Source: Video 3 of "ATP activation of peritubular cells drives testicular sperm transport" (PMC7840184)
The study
The authors work on testicular peritubular cells (TPCs), smooth muscle-like cells forming a single flat layer in the wall of mouse seminiferous tubules. They apply extracellular ATP to cultured cells, tubule slices, isolated tubules and living testes, and record calcium and movement.

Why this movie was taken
An acute 250 µm seminiferous tubule slice, bulk-loaded with the calcium dye fura-2/AM (which preferentially labels the outermost cell layer), is given 10 s ATP applications at increasing concentrations, 1 to 1000 µM. Each 1 Hz cycle captures two fluorescence images (340 and 380 nm excitation) and one reflected-light image. The two views of the recording are shown one after the other: first the f340/f380 ratio in rainbow colours (blue, low calcium; red, high), then the grey brightfield-like view. Scale bar 50 µm; the brightfield part is labelled replay speed 12.1x. Genotype is not stated for this movie.

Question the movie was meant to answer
Do calcium in the tubule wall and the tubule's position or shape change with ATP application, and does any change vary with concentration?

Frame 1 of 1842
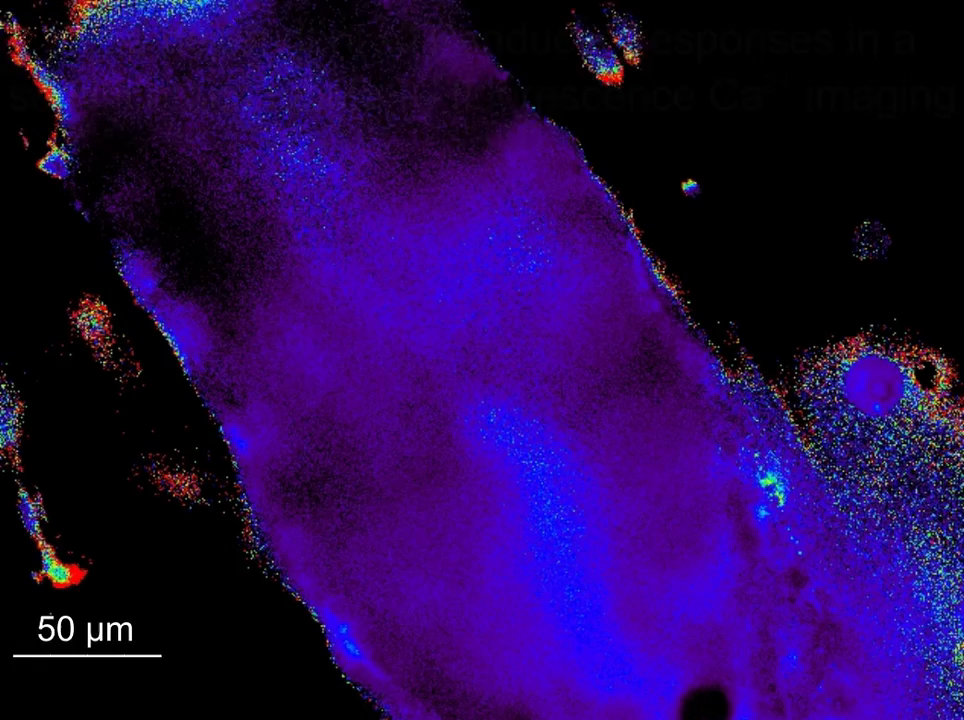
The seminiferous tubule rests before any visible calcium response to ATP, with a low fura-2 ratio along most of its wall and interior. That wall is a single flat layer of smooth muscle-like peritubular cells over a basement membrane. Inside it, Sertoli cells support germ cells, which mature toward the lumen. Newly released sperm barely swim, and work in rodents suggests that luminal fluid flow and wall contraction carry them toward the rete testis.

Extracellular ATP is a candidate trigger for that contraction. In smooth muscle generally, ATP opens P2X channels, which admit calcium, and activates P2Y receptors, which release stored calcium; calcium–calmodulin then switches on myosin light chain kinase. The rising doses will test whether wall calcium and tubule movement follow ATP concentration.

Here the wall cells show only a few slightly raised patches along both flanks, and a rounded cell beside the tubule, perhaps interstitial, is also low. The high-ratio speckle along the edges and in nearby tissue is probably noise where dye is sparse, so it is not evidence of active cells. The modestly higher band within the tubule may reflect luminal contents or uneven dye, since fura-2 favours the outermost layer. One frame cannot reveal spontaneous calcium flickers or contraction.

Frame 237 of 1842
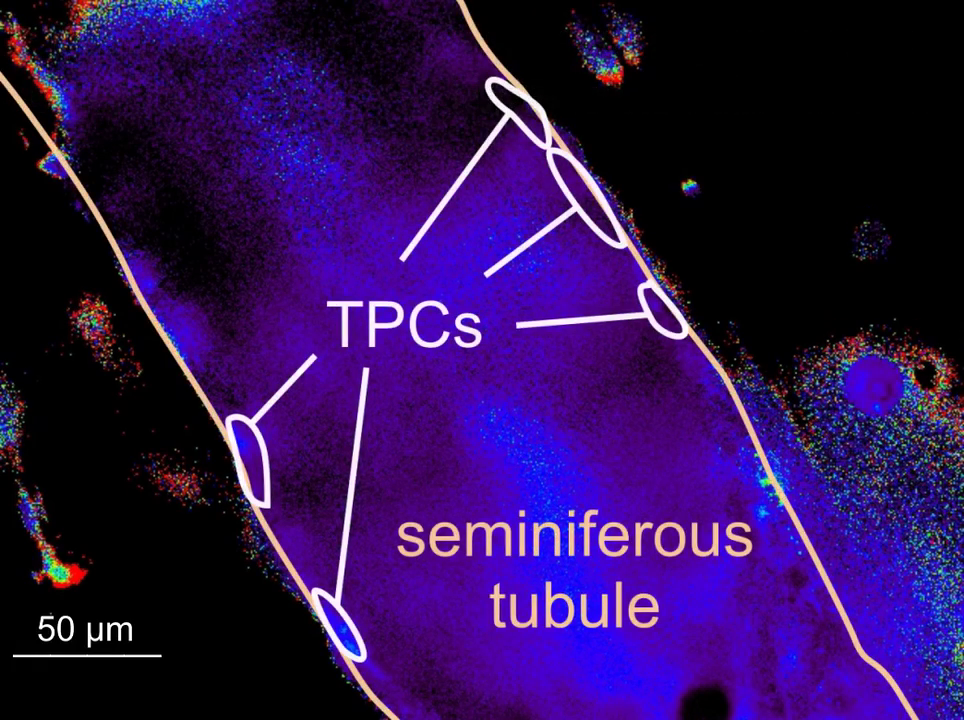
The peritubular cells are still shown in their resting, low-calcium state, with neither a calcium rise nor movement of the wall. Even the fine pixel speckle repeats unchanged, so this is probably a single held image; it cannot tell us whether the cells are quiet or flickering spontaneously.

The authors' outlines do identify the cells to follow: five peritubular cells, three on one flank and two on the other, seen edge-on as thin profiles roughly 20–40 µm long against the tubule border. The two on the flank nearer the scale bar coincide with slightly raised patches noted earlier, supporting a wall-cell origin there. The three opposite barely stand out from the tissue beneath, so resting ratio alone does not define these cells. The brighter speckled patch on their flank lies close to the border but is not among the marked cells, so its identity remains open.

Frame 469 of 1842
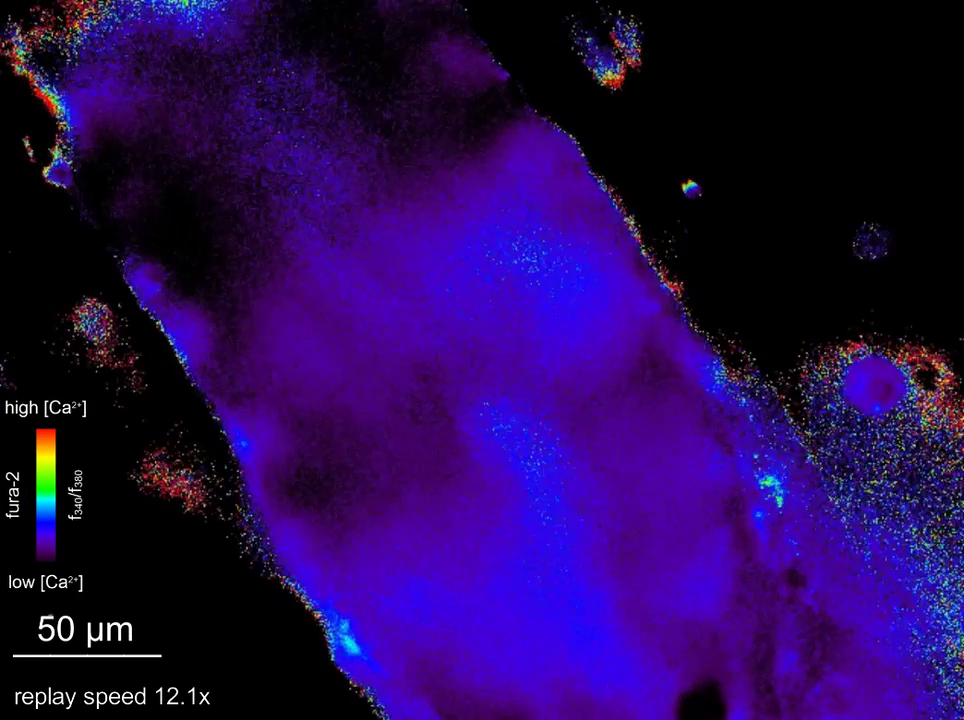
The peritubular cells answer 1 µM ATP unevenly: a few on the upper flank nearer the scale bar fire a strong, very brief calcium transient, while other wall cells rise only weakly. Once live recording begins, the wall stays quiet until well into the dose. A short stretch of that flank then jumps from a low ratio to the top of the scale and is back near baseline within a few seconds. Just afterwards the lower of the two marked cells on the same flank climbs from a modest ratio to a somewhat higher one, peaks around the disappearance of the dose label and is subsiding by the end. So wall cells differ in both sensitivity and time course, or ATP reaches the upper flank first.

Calcium probably enters through P2X channels, leaves stores after P2Y activation, or both; these frames cannot separate the routes. A broader, gentler rise inside the outline, strongest near the opposite wall, may come from peritubular cells above or below focus, although Sertoli or germ cells could contribute. The unidentified speckled patch shows no matching rise.

The tubule border and interior landmarks hold position in this view, so this dose evokes no obvious contraction so far.

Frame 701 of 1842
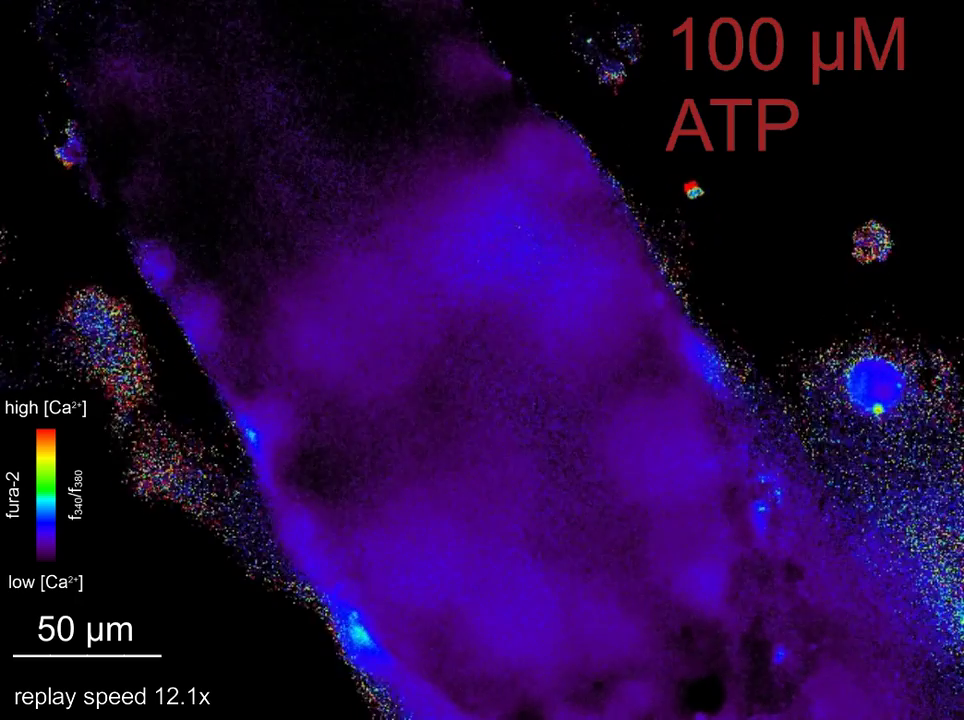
The peritubular cells answer 10 µM ATP with a strong calcium rise along most of both flanks, far more widespread and longer than at 1 µM, so wall calcium depends steeply on dose over this range. The flank nearer the scale bar leads, upper part first; its lower marked cell saturates, and the opposite flank follows within a few seconds and peaks lower. Ratio then falls close to baseline after the dose label is gone; calcium pumps have probably cleared it, with channel closure and washout.

Before this dose, short stretches of the upper scale-bar flank flicker once or twice with no ATP marked, suggesting brief spontaneous activity, or a late effect of 1 µM.

Two broad, blurred patches inside the outline rise and fall with the flanks. That supports peritubular cells out of focus, although Sertoli cells remain possible. The speckled patch stays out of the response, as does the rounded cell beside the tubule.

At the tubule's upper end, tissue of unknown identity peaks later and stays high. Its signal then vanishes in one step as the whole scene, including the rounded cell's ratio, changes. A similar step came before 10 µM. These steps are probably joins between separate recordings, so they show neither recovery nor contraction. The 100 µM label is now on, but the wall has not yet risen.

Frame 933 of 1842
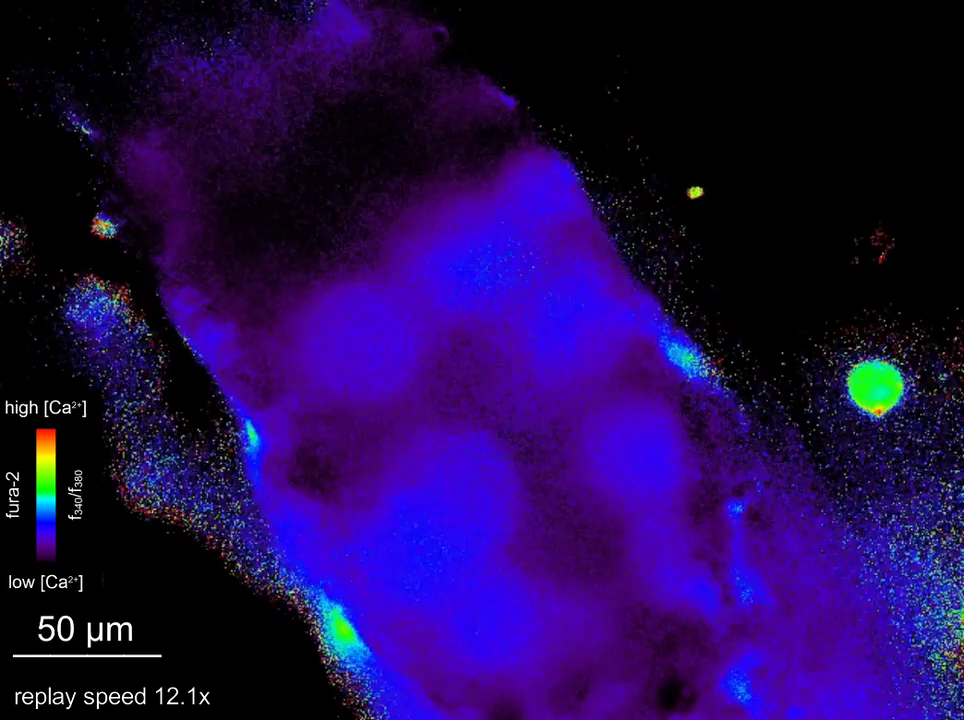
The peritubular wall responds strongly to both 100 and 1000 µM ATP, and the tubule now moves clearly. Calcium surges along both flanks with each dose, but the flanks differ. Upper cells on the flank facing the rounded cell respond more strongly with each tenfold step. The lower marked cell on the scale-bar flank, saturated at 10 and briefly at 100 µM, reaches only about half scale at 1000 µM. Receptor desensitisation, tissue moving through focus or local ATP access could explain that decline; one overall wall peak would hide it. Higher up, that flank gives repeated short spikes.

After 100 µM the upper scale-bar flank slides roughly 10 µm toward the lower end, and the opposite wall shifts a few micrometres inward. Both recover only partly; the rest of the displacement vanishes at an abrupt join before the next dose. At 1000 µM both move again, the opposite wall further. Wall calcium falls while displacement persists, as expected if myosin light chain dephosphorylation and elastic recoil lag calcium clearance.

Upper-end tissue loses its high ratio while still displaced, favouring calcium recovery, although after 100 µM a second rise appears at the edge of view before the join. The rounded cell responds more slowly, peaking near the end of the 100 µM dose. It recovers partly, then reaches a higher ratio after 1000 µM and is only slightly lower at the end, indicating slow clearance or continued entry.

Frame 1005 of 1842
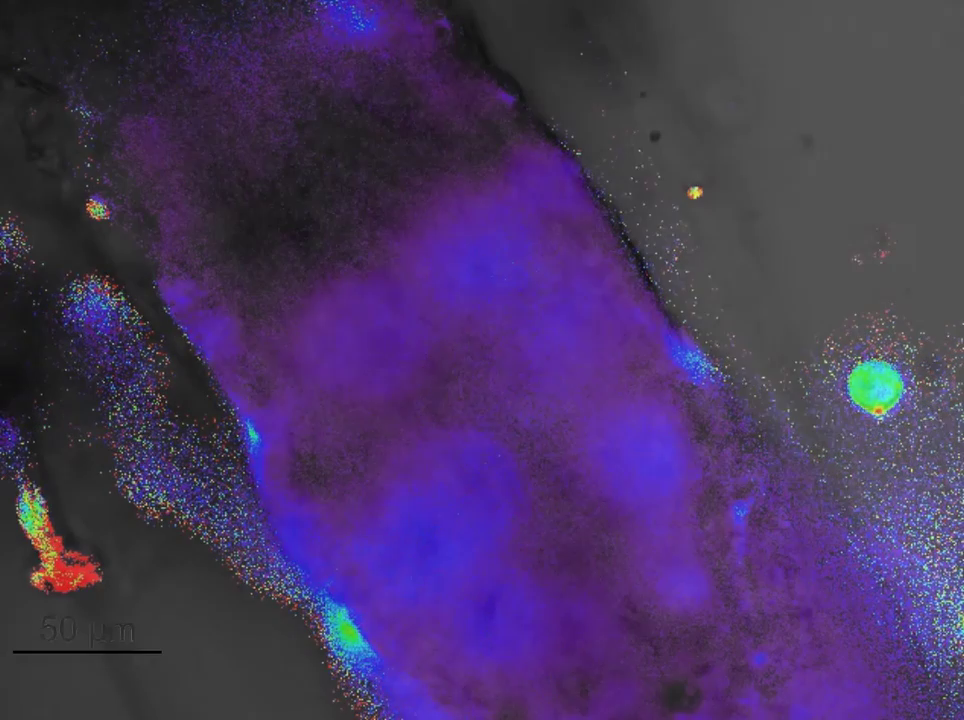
The peritubular wall is recovering from 1000 µM ATP: calcium falls while the tubule relaxes. The marked cell on the flank facing the rounded cell loses much of its remaining raised ratio, and that border moves outward by no more than about 2 µm, reversing a small part of its inward shift. Tissue along the upper opposite flank drifts further, by several micrometres. Myosin light chain dephosphorylation probably releases tension as pumps clear calcium, letting the stretched matrix and neighbouring tissue recoil. Recovery is uneven: the lower spot on the scale-bar flank hardly declines, perhaps through slower clearance or residual entry. It was already above its original level before this dose, having crept up from one dose to the next, so part of the residue is a raised resting ratio.

The rounded cell stays high and declines only slightly. Upper-end tissue brightens modestly, but its return into view or focus could explain that.

The calcium sequence then holds on one image while the reflected-light view fades in, so the later stillness is not physiological. The intensely high-ratio object by the scale bar had been hidden under the colour key; its appearance is not an ATP response.

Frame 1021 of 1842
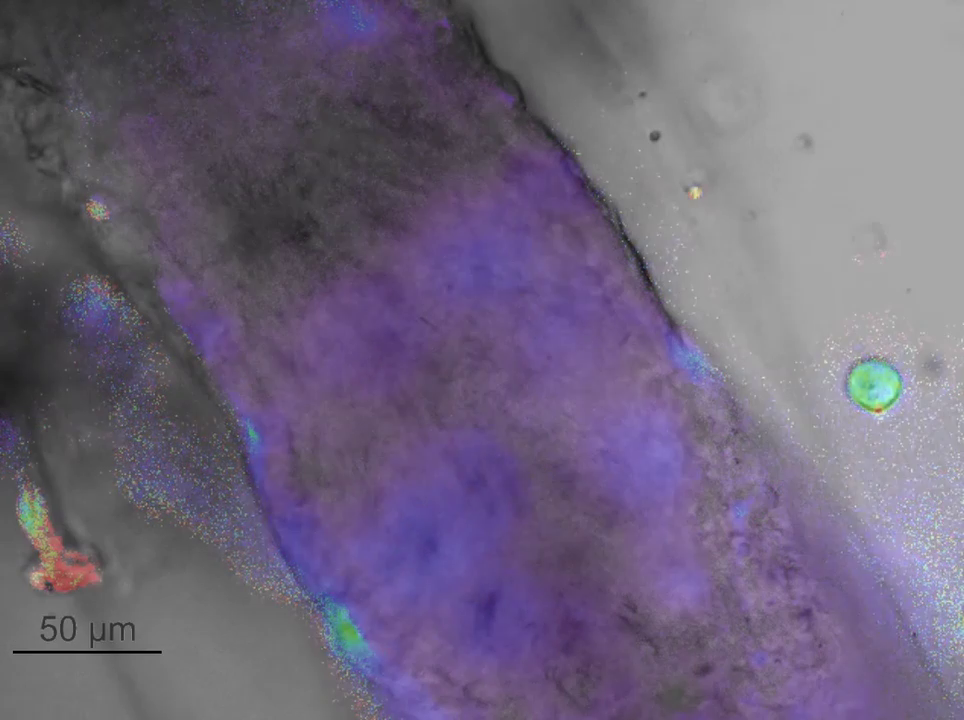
Nothing physiological happens here: the wall cells, the interior and the rounded cell keep the same calcium pattern as it fades uniformly into the reflected-light view, so the apparent loss of signal is not calcium recovery.

The overlap does help to place the sources. The two raised spots on the scale-bar flank and the marked cell on the opposite flank lie on the tubule border, where flat peritubular cells should be, which strengthens their assignment to the wall. The rounded cell has a smooth, intact outline and sits clear of the wall, so its prolonged calcium rise belongs to a separate cell, perhaps interstitial or detached during slicing. Much of the speckle around it overlies featureless bath, supporting the earlier reading of noise.

The broad interior patches match no distinct cell outlines, consistent with out-of-focus sources. The two views may come from different times, so small offsets between them cannot be read as contraction.

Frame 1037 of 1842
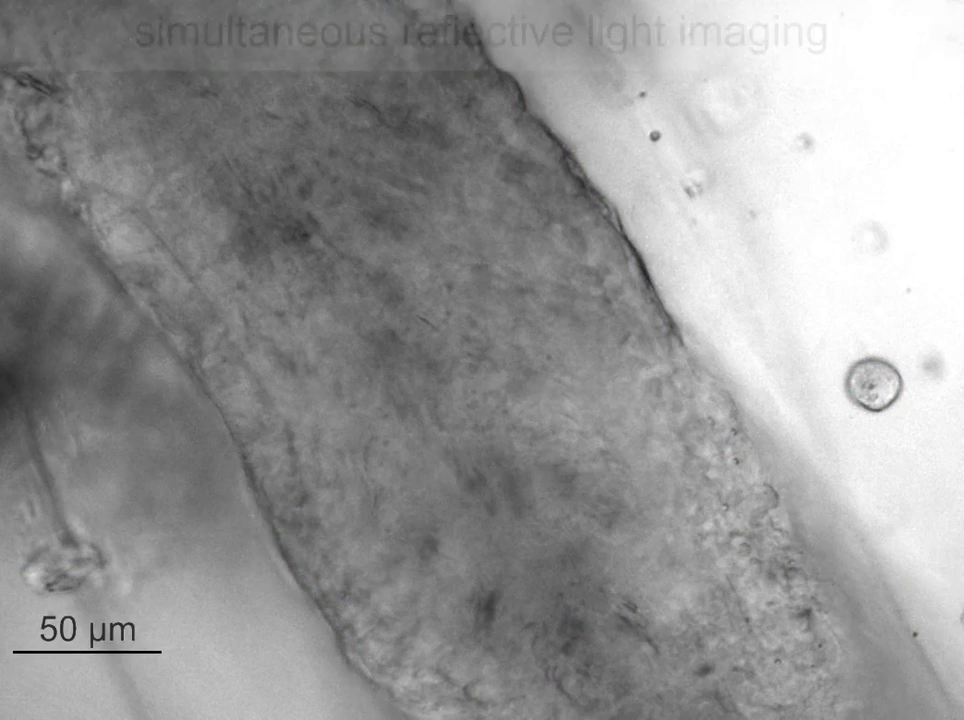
The tubule shows no physiological change here: the calcium map finishes fading out while the tissue beneath it stays in place. The title marks the reflected-light view as simultaneous, so it was captured in the same cycles as the calcium signal. Wall movement in the coming replay can therefore be matched to the calcium surges already seen, although this opening image may come from a different time than the last ratio image.

The peritubular layer and its matrix probably form the thin dark border along both flanks. On the flank facing the rounded cell, that border stops being crisp near the marked cell, and beyond it lies granular tissue, perhaps germ cells exposed by slicing or a wall tilted out of focus. Such a segment might move passively rather than contract.

The rounded cell is about 18 µm across, smooth and granular. The high-ratio object by the scale bar is ragged and refractile, probably damaged tissue or debris.

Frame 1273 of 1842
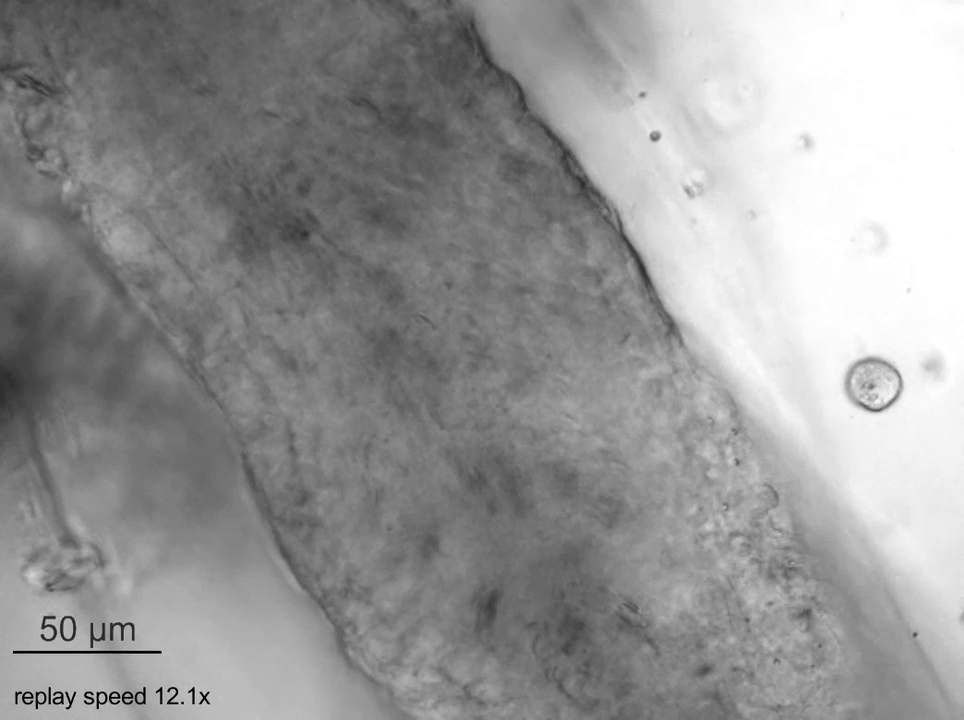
The tubule shows no contraction yet. Both borders, the interior landmarks and the rounded cell hold position, and no ATP dose is marked. The scene is probably a held image for most of this stretch, with playback only just starting when the replay label appears. This serves as the resting reference for later movement, but it cannot show whether the wall was spontaneously quiet.

The authors' outline gives the resting tubule a width of roughly 150 µm. It places the granular tissue facing the rounded cell inside the tubule, which fits germ cells or an obliquely viewed wall better than material stuck outside. The pale strip along the upper scale-bar flank also falls inside, so it may be outer epithelium or tilted wall. If peritubular cells shorten around this circumference, the borders should move inward; if the slice is merely dragged, both borders and the interior should shift together.

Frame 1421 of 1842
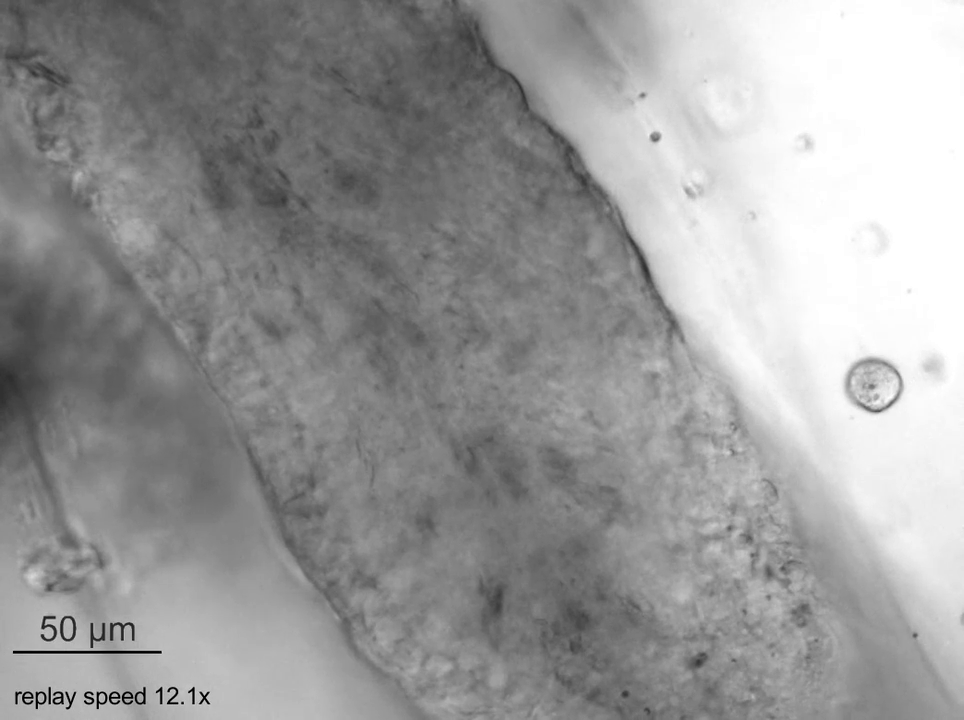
The tubule makes only a small, local movement with 1 µM ATP. Well into the marked dose, tissue on the upper scale-bar flank slides about 2–3 µm toward the lower end within a few seconds. It comes at about the same delay after the label, and in the same stretch of wall, as the brief strong calcium transient seen earlier at this dose, so a few peritubular cells have probably contracted. The opposite border and the lower tubule stay within about a micrometre, and the rounded cell stays fixed, so few cells contribute.

Later, with no dose marked, dark interior tissue, possibly clustered late spermatids, is suddenly displaced by about 15 µm toward the tubule's upper end, and its texture changes. The scale-bar flank moves a few micrometres and the opposite border hardly at all. The change is complete in one step, with stillness on either side. It falls at the same point in the dose sequence as the abrupt step in the calcium view.

This is therefore probably a join between two recordings, between which the tissue settled, rolled or drifted out of view. It should not be read as a delayed response to 1 µM or as spontaneous contraction, although neither can be excluded for the unrecorded gap.

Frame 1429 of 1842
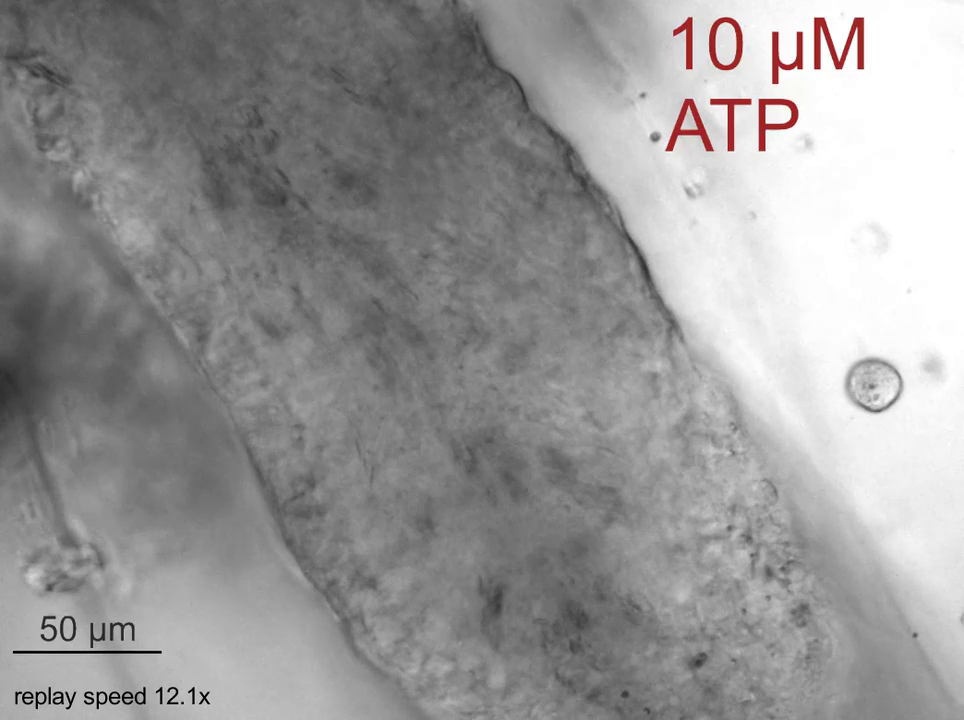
The tubule has only just begun to receive 10 µM ATP and its wall has not visibly contracted. Both borders, the dark interior tissue and the rounded cell stay in place, with no movement beyond a small fraction of a micrometre.

At the labelled replay speed this stretch probably covers only a few seconds of real time. Some delay is expected: ATP has to reach the slice, raise calcium in the peritubular cells, and then, as in smooth muscle generally, activate myosin light chain kinase before force builds. In the calcium view the wall likewise rose only well after the label appeared, so the response to this dose may still lie ahead.

The interior tissue keeps the position it had before the label appeared, so that shift was not caused by 10 µM ATP. The posture simply differs from the original resting outline, probably because this is a new recording, and it is not evidence of unfinished relaxation. Any new movement should be measured from here.

